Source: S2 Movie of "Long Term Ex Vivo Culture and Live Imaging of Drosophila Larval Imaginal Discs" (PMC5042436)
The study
The authors test a culture medium with a high insulin concentration for keeping Drosophila larval imaginal discs alive outside the animal, and use it with confocal live imaging to follow cell behaviour in wing, antennal and eye discs.

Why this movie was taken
It is part of the test of cell proliferation in cultured wing discs. A wing disc from a mid-third-instar larva expressing His2Av-GFP (green, marks chromosomes, so every nucleus is labelled) was dissected, embedded in low-gelling agarose and cultured at 25°C on an inverted confocal microscope. It is a single panel, apparently a 3D rendering of a z-stack inside a bounding box. Lines added by the authors link the two daughter cells of a division; they are annotations, not fluorescence. The printed clock (hr:min:sec) runs from 00:00:00 to 07:12:00 over 109 frames, which works out at 4 min per frame. The caption gives a 30 µm scale bar, but none is evident in the two frames checked. The orientation of the disc axes in the view is not stated.

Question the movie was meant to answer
Do cells divide in the cultured wing disc, and if so where, when and in what orientation?

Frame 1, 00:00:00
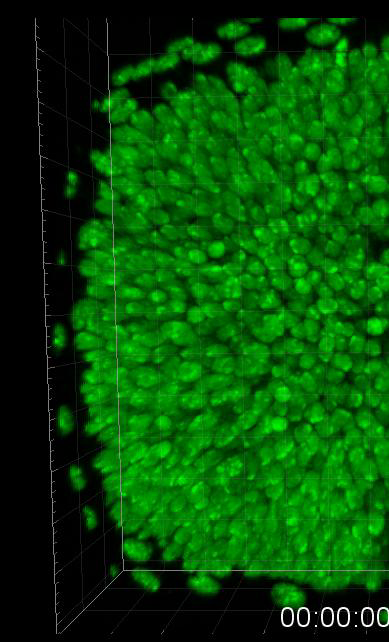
The wing disc is a growing epithelial sac, the larval precursor of the adult wing and part of the thorax. One face, the disc proper, is a single layer of tall, thin cells packed so tightly that their nuclei sit at staggered depths; the other, the peripodial epithelium, is mostly broad, flat cells. His2Av-GFP sits in chromatin, so we see nuclei but no cell outlines. The crowded nuclei here fit the disc proper, while the larger, spaced nuclei along its edge are probably peripodial or margin cells.

In discs generally, a nucleus moves to the apical surface before mitosis, the cell rounds up, and its chromosomes condense and separate, usually in the plane of the sheet. Growth depends on insulin signalling, which the culture medium must now supply. Cycles at this stage last roughly half a day, so seven hours should catch many cells dividing at most once, and 4-minute sampling should resolve mitosis.

At the start the tissue looks intact, with no obvious gaps or widespread nuclear fragmentation. Nuclei look elongated toward the margin and rounder centrally, perhaps because the curved sheet is viewed from different angles. A few round, brighter nuclei could be approaching mitosis, but one frame cannot establish that, and no daughter pair is linked yet.

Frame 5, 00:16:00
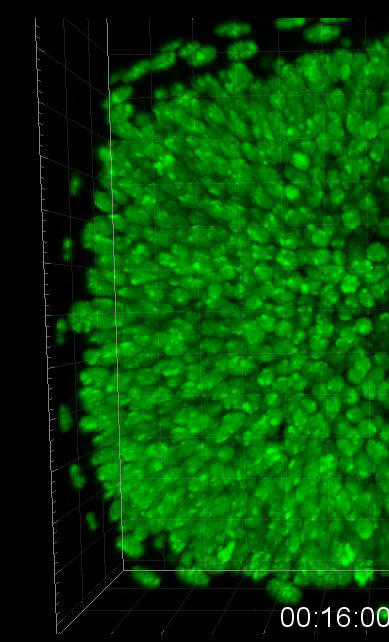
The disc is already proliferating in culture, with cells completing mitosis at scattered sites. In the disc's upper central region, one nucleus condensed into a bright, uneven clump, formed a compact bar by 8 min, probably a metaphase plate seen edge-on, and was linked as two daughters at 12 min. A cell lower in the epithelium ran about 4 min ahead: granular at time zero, it held a plate at 4 min and had already separated into two bodies at 8, though its link is also drawn at 12, so a link can trail anaphase by a frame. The authors link five pairs in all: one at 4 min, four at 12 min. One of these lies in the gap beside the presumed peripodial row, so mitosis is not restricted to the crowded columnar tissue; which layer that cell belongs to is unclear. Compaction makes His2Av-GFP brighter because the same histones occupy less volume; the signal dims as daughter chromatin decondenses and re-enters the crowd.

The division axes differ, some nearly along the upper edge and others steeply angled to it, but projection of a curved sheet distorts these angles. New bright clumps near the lower margin are probably the next mitoses. The earlier suspicion about round, bright nuclei weakens: one central example stayed round for 16 min, whereas a compact bar already present at the upper edge at time zero better predicted division.

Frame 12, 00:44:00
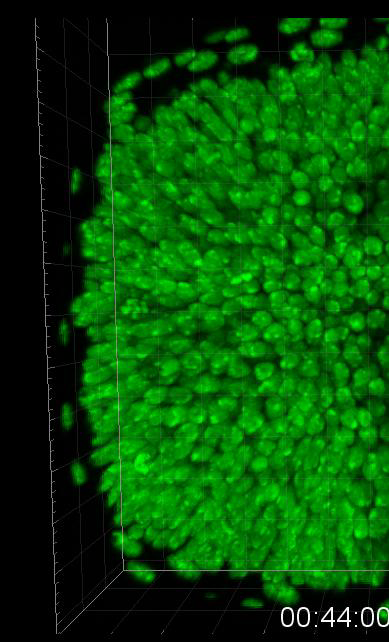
The disc proper keeps sending cells through mitosis, with divisions scattered rather than confined to one zone: at least nine new daughter pairs are linked between 20 and 40 min. Three lie near the lower margin, confirming the mitoses suspected there, followed by others in the upper, central and lower epithelium.

One central cell condensed its chromatin by 20 min, aligned it into a bar by 24 min and was linked as daughters by 32 min, so chromosome separation took only minutes. Its link is steep but not perpendicular to the bar, perhaps because the spindle turned or because the rendering foreshortens it. Above it, a cell that formed a clump at 36 min has held a bar since 40 min, probably a metaphase plate awaiting full spindle attachment.

Near the left margin, a beaded nucleus probably holds condensing chromosomes, although an apoptotic nucleus could look similar. A round, bright central nucleus has persisted without dividing, again showing that brightness alone predicts mitosis poorly.

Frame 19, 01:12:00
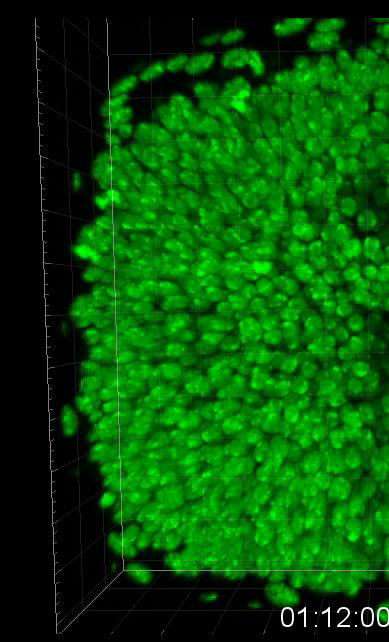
The beaded nucleus near the left margin was a cell in prophase: its chromatin compacted within 4 to 8 min, and by 56 min two bright bodies had replaced it, probably separating daughters. It did not persist as fragments, which argues against apoptosis.

Four pairs are linked in this interval, with different projected axes: near the lower left at 48 min, along the upper edge at 56, and two together at 60. One of the 60-min pairs, in the lower epithelium, condensed at 52 min, held a plate at 56 and was two bright ovals by 64, displaced roughly perpendicular to that plate, so its spindle was already close to its final axis. By 68 min these daughters had faded into their neighbours as the chromatin relaxed. The other 60-min pair divided at the lower left margin after holding a bar at 52 min. The small compact body seen just below it at 68 and 72 min is probably its lower daughter shifting along the edge, since it can be followed from the linked position; that makes pyknosis unlikely.

New mitoses have probably begun: a central compact body since 68 min, and bright clumps along the left and upper edges. An irregular bright nucleus within the presumed peripodial row could also be dividing, but remains unresolved.

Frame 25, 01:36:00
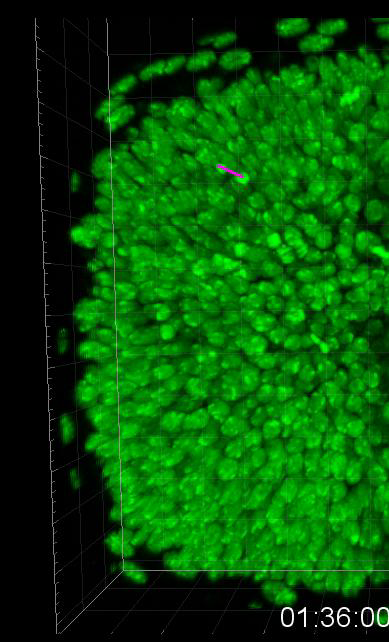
Mitosis continues across the disc proper, with five more daughter pairs linked. The central compact body was a mitotic cell, linked at 76 min; the upper of the left-edge clumps followed at 80 min. The lower one became two bright bodies by 76 min without a link, probably another division.

One cell inside the left margin shows the sequence clearly: chromatin clumped from 76 min, formed a bar at 88 min and was linked as daughters at 92 min, roughly perpendicular to it. By 96 min both daughters were dimming as their chromatin relaxed. Near the centre, a bar at 92 min gave way to bright bodies on either side, probably unlinked daughters, so the links may undercount divisions. A plate seen one frame before separation is close to the final axis here, but an earlier one need not be: in other work, wing disc spindles tilt widely, relative to the tissue plane, after they form and settle only as anaphase nears [PMC4958339].

The irregular body in the presumed peripodial row disappeared without establishing division. A new bar near the centre and bright clumps toward the upper right suggest further mitoses.

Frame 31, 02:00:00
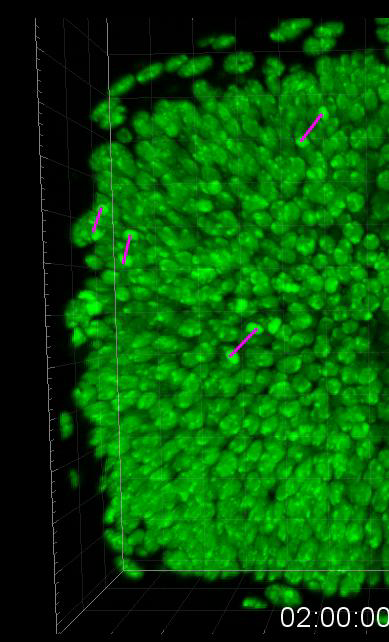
Proliferation continues: eleven more daughter pairs are linked across the upper and central disc proper and along its left margin. One of the upper-right clumps was indeed mitotic, linked by 100 min.

Two nearby cells at the left margin each held a bar at 116 min and were linked at 120 min, roughly perpendicular to it. Their projected axes are nearly parallel, but two central neighbours divided along almost perpendicular ones. In the lower of these, a plate at 112 min became closely spaced chromatin bodies at 116 min and separated daughters at 120 min. In these cells the last plate before separation already marks the division axis, while neighbouring cells need not share an orientation.

No links appear in the lower third in this interval, but divisions occurred there earlier, so this may be chance.

Small, round, compact bodies appeared at the left edge by 108 min without forming a visible plate. The upper one was brightest at 112 min and had dimmed toward its neighbours by 120, as relaxing daughter chromatin would, which argues against pyknosis there; without a visible partner its origin stays open.

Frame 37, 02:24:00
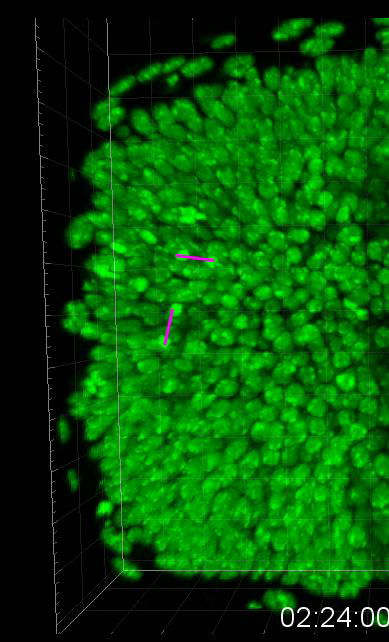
Cells keep dividing across the disc proper, with nine more daughter pairs linked, mostly in the upper and left-central epithelium. One pair in the lower third at 128 min supports the idea that the earlier gap there was chance. A bright left-edge clump was linked at 124 min, so at least some suspect chromatin there was mitotic rather than pyknotic.

Left of centre, several nearby cells entered mitosis within minutes of each other, but along different axes. One clumped by 132 min, compacted by 140 and was linked at 144 min, steeply across its broad chromatin body. A neighbour's tilted bar at 136 min gave way to daughters roughly perpendicular to it at 140 min. Nearer the margin, however, an elongated body at 136 min lay closer to the later division axis; it may already have been in early anaphase, or its plate was seen obliquely.

An upper-left bar is probably the next metaphase. A compact body at the lower left margin, bright since 136 min, remains unresolved.

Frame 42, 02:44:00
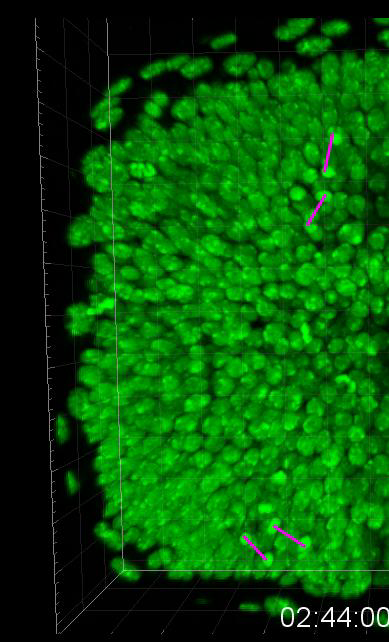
Mitosis continues across the disc proper, with eleven more daughter links added, including four near the lower margin; this strengthens the idea that the earlier gap there was chance. The upper-left metaphase plate was linked as daughters at 148 min, steeply across its long axis. A left-central cell followed the same course: a plate at 152 min, linked roughly perpendicular to it at 156, with both daughters faded by 164 as their chromatin relaxed.

In the lower epithelium, a plate at 156 min gave way to two bright bodies by 164, probably an unlinked division. The two latest lower links lie close to daughters linked eight minutes earlier; they probably mark neighbouring cells, since a second cycle that fast is implausible.

One cell between the presumed peripodial row and the columnar tissue also divided, clumping from 152 min and linked at 160. Whether it is peripodial or marginal is unclear. The bright lower-left body had a smaller companion just below it at 148 min, and both had dimmed by 152, so it may have divided rather than died. Close by at the lower margin, another cell had clumped chromatin from 148 min and gave two bodies by 156 to 160, probably a further unlinked division. Bars at the left margin and centre are probably the next metaphases.

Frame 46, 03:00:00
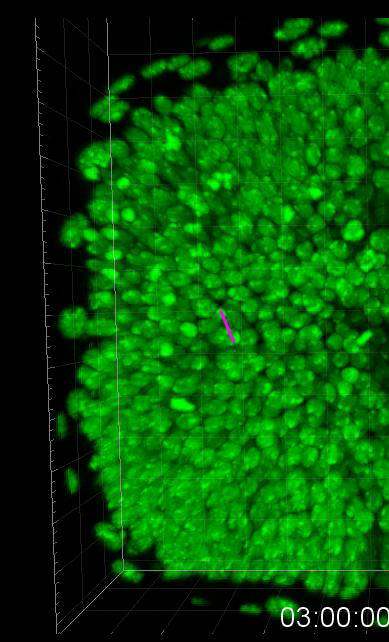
A cluster of cells in the left and left-central disc proper enters and completes mitosis almost together. Only three new pairs are linked, but the chromatin suggests more divisions: the left-margin plate seen at 164 min gave way within 4 min to bright bodies on either side. By 172 min several cells along the left margin and just inside it carried clumps or bars, and by 180 these had been replaced by separate bright bodies, the largest number of condensed bodies in view so far. Many are probably daughters not yet linked, often stacked along steep, similar projected axes.

The linked cells set the tempo. One right of centre went from an irregular clump at 164 min to a plate at 168 and daughters at 172, roughly perpendicular to it; the earlier central bar also divided across its plate.

In other work, small groups of neighbouring wing disc cells often share a cell-cycle phase, perhaps through coordinated G2 exit driven by String/Cdc25, though chance could also produce this cluster. Two bars, one left of centre and one to the right, are probably the next metaphases.

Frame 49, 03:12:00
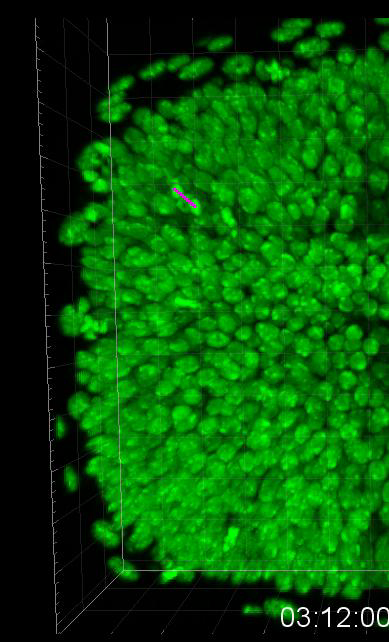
The cluster of left-side cells is leaving mitosis: their bright paired bodies have faded into the crowd by 192 min, supporting the reading that they were unlinked daughters whose chromatin then relaxed. Elsewhere the disc proper keeps dividing, with five new links. Both predicted metaphases were confirmed, left of centre at 184 min and to the right at 188, each roughly perpendicular to its plate.

Two neighbours right of centre, whose large, rounded, granular nuclei had been visible since about 172 min, held bars at 184; both bars were gone by 192, probably through unlinked divisions. Enlargement and granularity thus preceded the plate by around 12 min and may predict mitosis better than brightness alone. A left-margin bar at 188 min likewise gave way to bright bodies above and below it.

New bars left of centre and near the lower margin are probably metaphases, while beaded chromatin at the left margin suggests prophase. A lobed, condensed nucleus in the gap beside the presumed peripodial row, clumped since 188 min, is probably entering mitosis, but its layer is uncertain.

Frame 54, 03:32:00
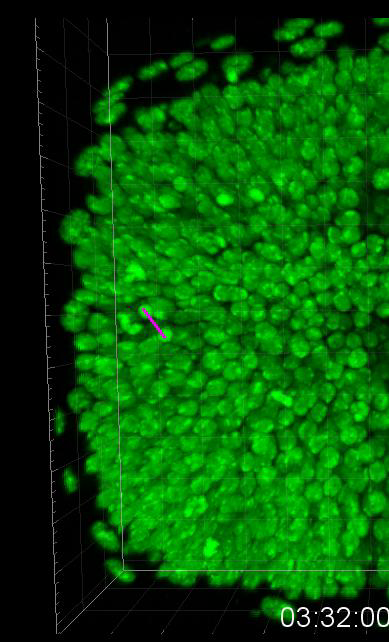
Cells of the disc proper keep completing mitosis, with seven new daughter pairs linked. The three metaphases suspected in the upper-central, left-central and lower epithelium separated by 196 min, each roughly perpendicular to its plate. The beaded left-margin nucleus was indeed mitotic, linked at 200 min.

Two nearby upper cells took about 12 min from visibly clumped chromatin to separated daughters. One clumped at 196 min and was linked at 208. The other had a granular nucleus at 200 min and a steep plate at 204 and 208, now replaced by two compact bodies on either side, almost certainly unlinked daughters. This supports granularity as an early sign of mitosis. Their axes differ markedly, so each spindle probably follows cues within its own cell, such as shape or cortical anchoring, although projection distorts the angles.

Cells beside the presumed peripodial row divide too. The lobed nucleus there split into two compact bodies by 196 min, which dimmed by 204. A second cell, near the left end of the row, was granular at 196, clumped at 200 and two rounded bodies by 208. Neither was linked, and their layer remains uncertain. A bar below centre is probably the next metaphase; bright clumps on the left and near the lower margin probably mark further mitoses.

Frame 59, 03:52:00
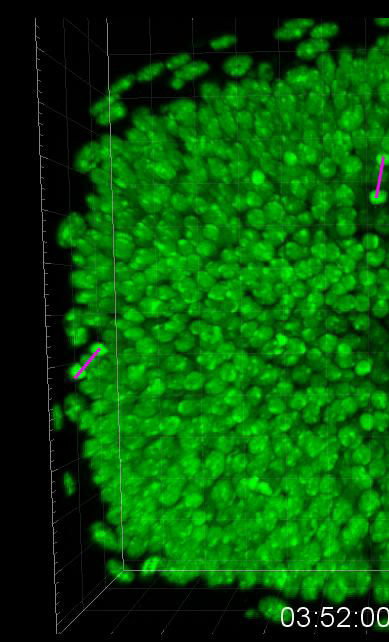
Cells of the disc proper keep completing mitosis, with six more daughter pairs linked across its upper, lower and left-marginal regions. Granular nuclei again forecast division: one lower cell had speckled chromatin at 212 min, a bar by 220 and linked daughters at 224. A left-margin cell was enlarged and beaded by 220, held a tilted plate at 224, looked rounder at 228 and was linked at 232. Both divided roughly across their plates, along different axes; the rounder view suggests that the left-margin plate tipped before the final axis was set.

The lower-margin clump was indeed mitotic, linked at 216. On the left, another clump elongated and then gave two bright bodies along that length by 220, probably unlinked daughters already in early anaphase when elongated. The bar below centre also divided: it held an oblique plate at 212 min and had given a bright body on either side by 216 to 220, without a link. The upper-central daughters linked at 228 remain compact at 232, so chromatin relaxation lags separation by at least 4 min here.

Bright clumps near the centre, in the lower epithelium and at the lower-left margin probably mark further mitoses; the lower-epithelial one has lengthened into a bar at 232, probably a plate.

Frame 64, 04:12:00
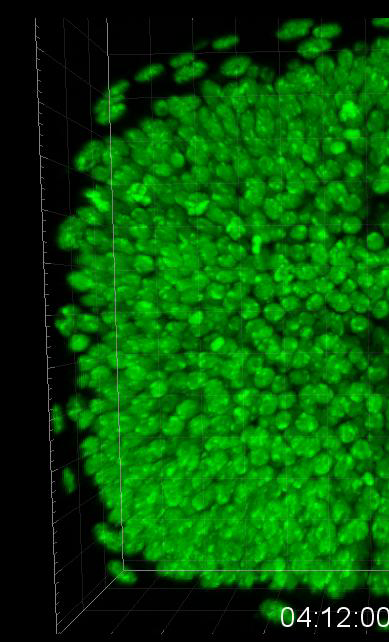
Cells of the disc proper continue dividing, and a new group is entering mitosis in its upper-left part. Only three pairs are linked, but by 252 min four neighbouring nuclei there, from the margin inward, have clumped or granular chromatin, and a fifth holds a steep bar, probably a metaphase plate. As in the earlier left-side cluster, these cells may share a cell-cycle phase, though chance remains possible.

One left-central cell spans the whole sequence: its nucleus was beaded at 232 and 236 min, held a tilted plate at 240 and 244, and was linked at 248, roughly perpendicular to it. Both daughters are still compact 4 min later. An upper-left cell went faster, from clump at 236 to plate at 240 and daughters at 244, also across its plate. The lower-left marginal clump was mitotic too, becoming two bodies by 236 and linked at 240.

Toward the upper right, condensed chromatin has given way to several bright bodies, probably including unlinked daughters. The lower-epithelial bar likewise split within 4 min into two bodies on either side by 236 min, which faded by 244 as relaxing daughters do, so this division also went unlinked.

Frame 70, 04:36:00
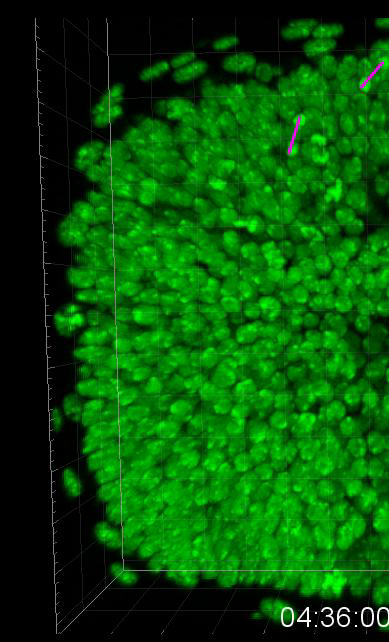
The group of upper-left cells caught entering mitosis is now completing it. The clumped marginal nucleus was linked as daughters at 256 min. Its granular neighbour formed a tilted plate at 256, looked rounder and ring-like at 260 and was linked at 264, roughly perpendicular to the first plate. The rounder view may be the plate tipping toward us as the spindle turned, before its axis settled. Farther inward, a ring-like nucleus at 256 min had become two bodies, steeply apart, by 260. Its neighbour held a steep bar at 256 and a strongly tilted one at 260, then gave two bodies across that second position by 264. Both are probably unlinked divisions, and the second suggests that a spindle can swing markedly within 4 min. The outcome of the original innermost bar is unclear.

Elsewhere, a lower-right plate at 260 min divided across its face by 264. Two upper-right cells took about 12 min from visible clumping to linked daughters at 276. Beside them, one plate has become two closely spaced bodies, probably early anaphase.

A left-central bar, a beaded left-margin nucleus and a lower-margin clump probably mark the next mitoses. Five pairs are linked in this interval; after more than four hours, cells still enter and finish division readily.

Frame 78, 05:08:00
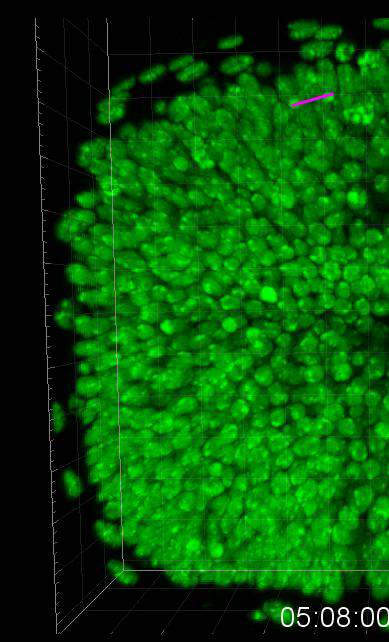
Cells of the disc proper are still dividing after five hours, with at least eight more daughter pairs linked, so the medium still supports mitosis. The upper-right cell with two closely spaced bodies was in anaphase, linked at 280 min. Two neighbouring lower-left cells with clumped chromatin at 292 were both linked by 304, one along a steep axis and the other nearly parallel to the lower margin. At the top, a steep plate at 304 was linked across its face at 308. A ring-like nucleus at 280, probably a prometaphase chromosome rosette, was linked at 292.

The left-central bar resolved into parallel bands at 280 min and two separate bodies by 288, probably anaphase and an unlinked division. Nearer the left margin, an oblique bar at 292 and 296 gave a body on either side by 300. The beaded left-margin nucleus compacted and then dimmed without clear daughters.

Near the centre, a cell with a large granular nucleus at 276 min narrowed to a thin bar by 288 and showed two adjacent bodies at 296, but these were replaced by one smooth, very bright sphere, still present at 308. The preceding bar and pair favour a mitotic origin, with daughters overlapping in the view or failing to part, over pyknosis. Large granular nuclei at the upper right probably mark the next mitoses.

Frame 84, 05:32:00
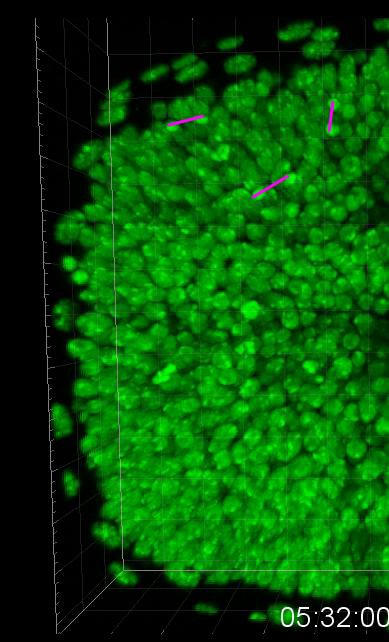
Cells of the disc proper are still dividing, mostly in its upper part, with nine more daughter pairs linked. As suspected, the large granular upper-right nuclei were entering mitosis: a tilted clump and a steep bar at 312 min were followed by nearby links at 316 and 320. At the upper edge, beside the presumed peripodial row, one clump had become two bodies by 312 and a neighbouring bar gave way to bodies on either side by 320, probably unlinked daughters. An upper-left cell clumped by 324, held a steep plate at 328 and was linked across it at 332.

Two upper-central neighbours divided 8 min apart along markedly different axes, again suggesting that each spindle is oriented by its own cell. A left-margin cell became beaded by 320 and was linked at 328; its daughters remain round and compact.

The central bright body has changed shape but persisted for 24 min without clear separation. Its smaller companions faded, as relaxing daughters would. Persistence alone would fit pyknosis, but the body followed an apparent plate and pair, so daughters lying one behind the other, failed separation or mitotic arrest are at least as likely. A new left-central bar is probably the next metaphase.

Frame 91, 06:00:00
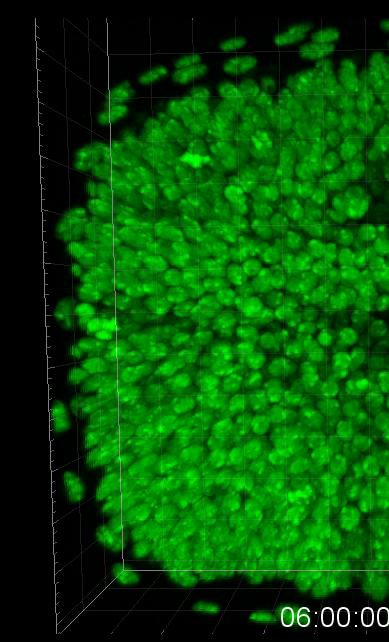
Cells of the disc proper still complete mitosis at six hours, with four more pairs linked, and new ones are entering it. The left-central bar was a metaphase plate: it held its tilt until 336 min and was linked across it at 340; its daughters were still compact at 344 and faded by 352. An upper cell followed a similar course, clumped at 336 and linked at 340. The other two pairs, linked at 348 and 356, lie right of centre. Four links in 28 min is sparser than in the preceding half hour, though links miss some divisions.

At the left margin, a nucleus with granular chromatin at 340 formed a bar at 344, with a bright body on either side by 352, probably its daughters. An adjacent nucleus then brightened and is clumped at 360, perhaps entering mitosis.

The central bright body dimmed and regained nuclear texture from 340 min, so its chromatin is relaxing rather than degrading; slow exit from mitosis fits best. The irregular, spiky upper-left bar probably holds chromosomes still congressing to a plate. Clumped nuclei to its right and near the lower margin may follow.

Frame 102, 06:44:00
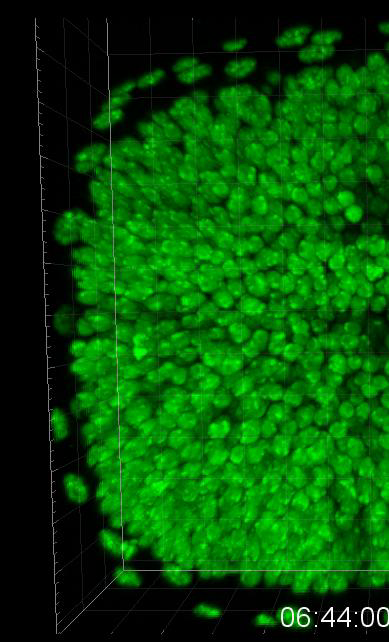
Cells of the disc proper keep dividing well past six hours, with seven more pairs linked, mainly in its upper and right-hand parts. The spiky upper-left bar was indeed approaching metaphase, linked across its length at 364 min. The upper clump seen at 360 held a bar at 364 and 368 and was linked at 372, and a third upper cell held a tilted plate until 372 and was linked across it at 376. The left-margin clump was linked at 372 as well. The lower clump formed a bar at 364 and gave two round bodies by 376 without a link.

One upper-right cell shows a slow approach to mitosis: its nucleus was already large and granular at 360 min, clumped by 376, compact by 384 and linked as daughters at 388. Both daughters are still round and compact 16 min later, so their chromatin is relaxing more slowly than in many earlier pairs.

A left-central nucleus, beaded at 396, is now a compact, steep body, probably nearing metaphase. Few other nuclei look condensed: condensed bodies in view are down to about half their earlier average, while overall His2Av-GFP brightness is steady, so bleaching does not explain the drop. Proliferation may be slowing, although divisions arrive in bursts.

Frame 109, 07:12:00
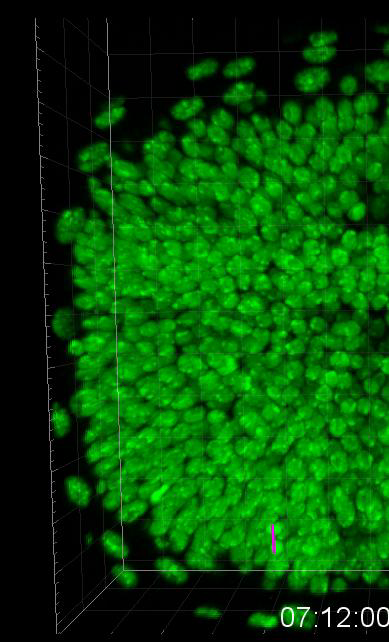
Cells of the disc proper are still completing mitosis at the end of more than seven hours, so division has continued throughout culture, though only two pairs are linked in these last 28 min and few nuclei look condensed. The steep left-central body was a metaphase plate: two bright bodies lay on either side by 408 min and had faded by 424. A lower cell went from clumped chromatin to a bar at 412 and 416 and was linked across it at 420; its daughters were two round bodies at 424. Near the lower margin, a ring-like nucleus at 416, probably a prometaphase rosette, compacted by 424, split by 428 and was linked at 432, so an individual mitosis remains fast even if fewer cells enter it.

A lower-left bar may be the next metaphase. The compact body outside the nearby margin brightened and then disappeared without daughters, leaving death or an obscured division possible. The looser packing in the last frame arises within 4 min and probably reflects a changed depth of view rather than cell loss. Across the movie, divisions were scattered and sometimes clustered, with varied projected axes; true orientations would need 3D measurement.

